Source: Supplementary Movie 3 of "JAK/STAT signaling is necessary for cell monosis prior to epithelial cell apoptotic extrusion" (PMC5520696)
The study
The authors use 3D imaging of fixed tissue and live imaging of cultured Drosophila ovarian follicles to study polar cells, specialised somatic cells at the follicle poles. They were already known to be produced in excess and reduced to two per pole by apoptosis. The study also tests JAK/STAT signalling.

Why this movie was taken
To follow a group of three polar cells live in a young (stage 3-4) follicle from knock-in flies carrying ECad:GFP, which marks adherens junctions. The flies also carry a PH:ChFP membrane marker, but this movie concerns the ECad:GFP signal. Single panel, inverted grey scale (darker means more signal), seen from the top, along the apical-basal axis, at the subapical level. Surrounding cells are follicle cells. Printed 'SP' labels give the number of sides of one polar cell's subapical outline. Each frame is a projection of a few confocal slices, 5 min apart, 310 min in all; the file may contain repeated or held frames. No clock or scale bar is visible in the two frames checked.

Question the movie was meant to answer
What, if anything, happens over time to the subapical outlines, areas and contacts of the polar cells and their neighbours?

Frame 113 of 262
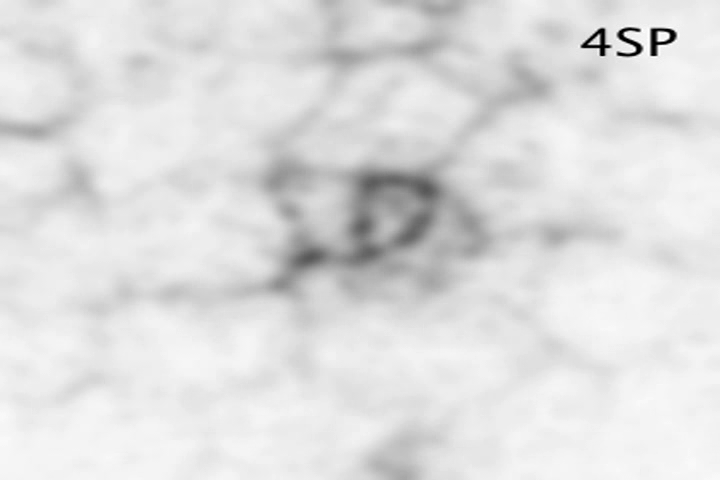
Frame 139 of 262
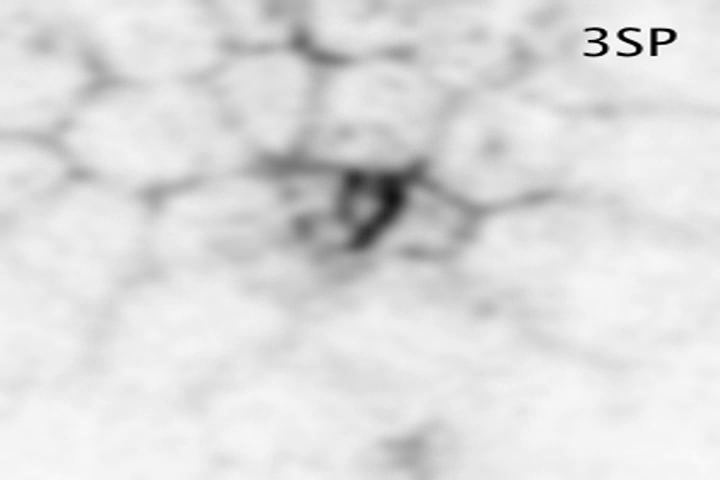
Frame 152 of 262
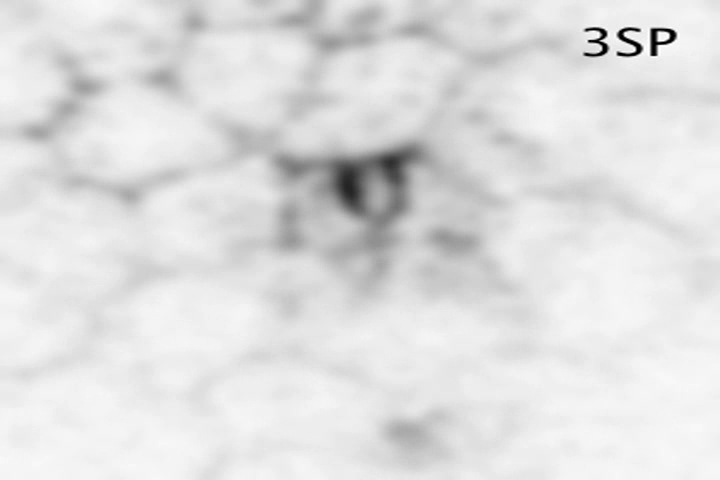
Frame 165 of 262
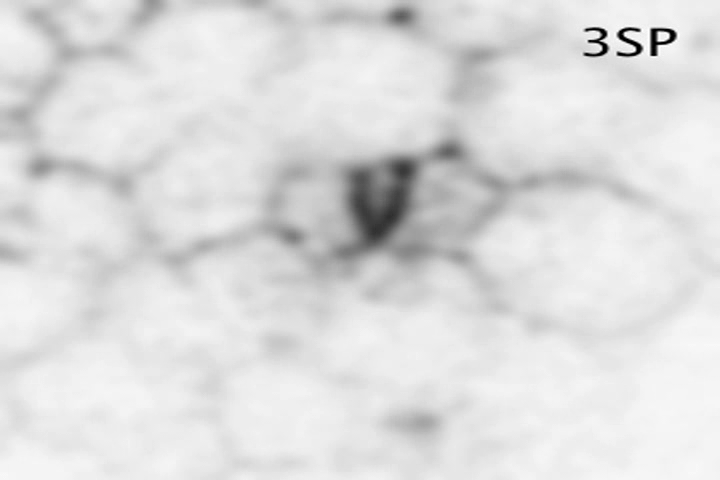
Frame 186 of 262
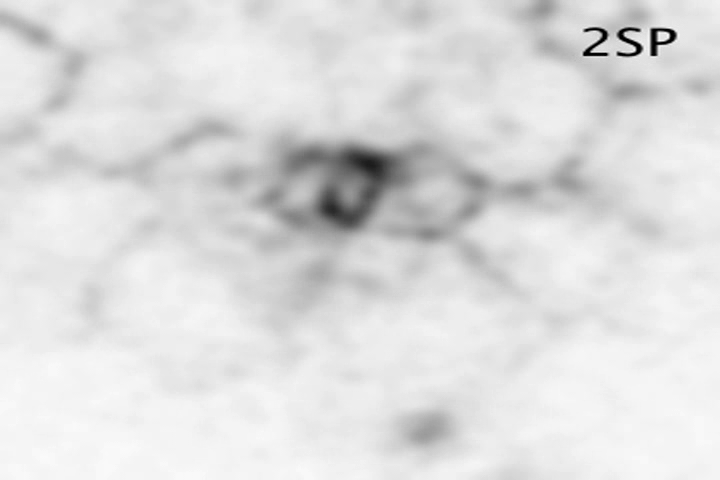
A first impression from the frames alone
Contacts are lost irreversibly while the apex narrows and reopens, and the first loss follows one of its widest states. The printed score goes 4 to 3 to 2 and never rises. The apex is broad and D-shaped at frame 113, just before the first loss. It is wide again at frame 201, after the second loss. If apical shrinkage alone drove neighbour loss, losses should cluster at the smallest areas. A guess is that contact exchange is a separate, ratchet-like process at individual junctions, acting on a fluctuating outline. Shifting optical level could mimic part of the area change, and the score itself is the authors' judgement.

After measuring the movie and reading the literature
Doomed cell's outline wobbles while losing neighbours
In one filmed group, a surplus cell in the fly ovary loses its outer neighbours (2 scored losses) while its outline shrinks overall and wobbles; the first loss falls midway through a long narrowing, and two events in one cell cannot show that neighbours are lost by a separate one-way mechanism.

Missing first: deciding whether contact loss is separate from apical narrowing needs a level-corrected z-stack, junction-by-junction lengths, a myosin reporter and many groups. None is available. This is one cell, one movie and two scored losses; the other movie opened starts too late.

What is seen. A surplus polar cell, being wrapped by its two sisters, loses follicle-cell contacts at 150 and 215 min by the authors' printed score, which never rises. Hand-seeded outlines at 62 acquisitions shrink overall but vary widely, in fair agreement with the published graph (r=0.79). The apex is broad at 135 min (rank 4 of 62) and again at 235 min (rank 10), before falling to about a third of that within 15 min. The reader's two wide states are therefore real in the pixels.

What the timing says. One of two losses follows an unusually wide state. That loss lies inside the longest unbroken narrowing of the movie, seven steps from 135 to 170 min, so narrowing precedes it, close to what the reader said would refute the idea. Yet neither loss occurs at a small area (44th and 34th from smallest of 62), and area before the losses is higher than at random pairs of times (p=0.035, post hoc, n=2). The steepest fall, after 235 min, accompanies no scored loss. These points favour the reader and stop me calling the idea wrong.

Is the widening special to this cell? Two controls disagree. In Figure 3d all three polar cells are large at 140 min and the ratio to its sisters does not rise. My own cluster outlines, with faint hand-bounded edges, show the central share rising at 135 and 235 min without the sisters growing. This is unresolved. Choice of plane and the joining of eight films remain live: the biggest jump follows a dim acquisition, although sharpness and brightness do not predict area.

Irreversibility is untested. After the two-sided call the cell's top stays blunt against the follicle-cell border, so brief re-contact is possible.

The source paper plots the peak before the first loss but describes only progressive decrease; it does not sample the 235 min reopening. Its fixed groups show area ratio falling with side number in control and upd-RNAi. The nearest outside paper opened describes pulsed, ratchet-like constriction with asynchronous junction shrinkage in mouse epiblast; reversible junction fluctuation is known in fly notum.

Judgement (inference): fluctuating net constriction is likeliest; a separate ratchet is neither shown nor excluded. New, if real, is one brief reopening in one cell.

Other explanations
1. Optical level or film joins make a substantial part of the narrowing and reopening (about 45%, can coexist). FOR: eight films concatenated, brightest plane +/-2 slices chosen per time point; largest 5-min jump (+1492 px, 115 min) follows the dim acquisition at 110 min. AGAINST: detrended area is uncorrelated with sharpness or mean intensity (rho -0.04, 0.07); no brightness dip at 235 min; cluster area did not rise then. Join positions are inferred. Needs the z-stack, which is not supplied.
2. Junction-level ratchet decoupled from area (finder; about 12%). FOR: 2 of 2 losses at non-minimal area; rebound after the second; label never rises; reopening seems specific to the central cell. AGAINST: 2 events, judged labels, first loss within a long fall, population coupling of area and sides.
3. Pulsed constriction with asynchronous junction shrinkage, as in mouse epiblast (about 45%; a mechanistic form of the best explanation). FOR: same phenomenology at 5-min sampling. AGAINST: junctions and myosin unmeasured here.
4. Chance placement of two label switches on a fluctuating trace (about 35% for the pre-loss breadth). AGAINST: p=0.035, post hoc.
5. Cluster-wide swelling (about 30%). FOR: Fig 3d at 140 min. AGAINST: my cluster outlines.

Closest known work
PMC5520696 (source, opened): same cell and movie, areas and side numbers plotted; does not align area with contact loss. PMC10171865 (nearest outside paper, opened; mouse gastrulation): ingressing cells show area fluctuations, pulsed ratchet-like constriction, gradual loss of edges and asynchronous junction shrinkage (41 cells for area, 51 junctions); junctions there shrink faster during constriction pulses, i.e. coupled to area. PMC5703647 (opened; fly notum): neighbour exchange by stochastic junction fluctuation, often reversible, no extrusion. PMC9473917 (opened at search terms; E-cadherin/JAK-STAT follow-up): no live area/contact analysis in the passages shown. PMC8180261 and PMC7403717 (abstracts only). Left as new: only the unplotted 230-235 min reopening after the 2SP call, in one cell.

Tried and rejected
Automatic tracked contour collapsed on junction spots and was discarded; hand-seeded fit used instead. Gap between lower tip and follicle-cell edge: noisy, not relied on. Global defocus as a linear predictor of area: no correlation. upd-RNAi as a separation of area loss from contact loss: dropped, Fig 7c area ratio still tracks side number. My earlier statements that the pre-loss breadth is shared by the cluster and that the first loss sits in the strongest constriction: withdrawn after a check.

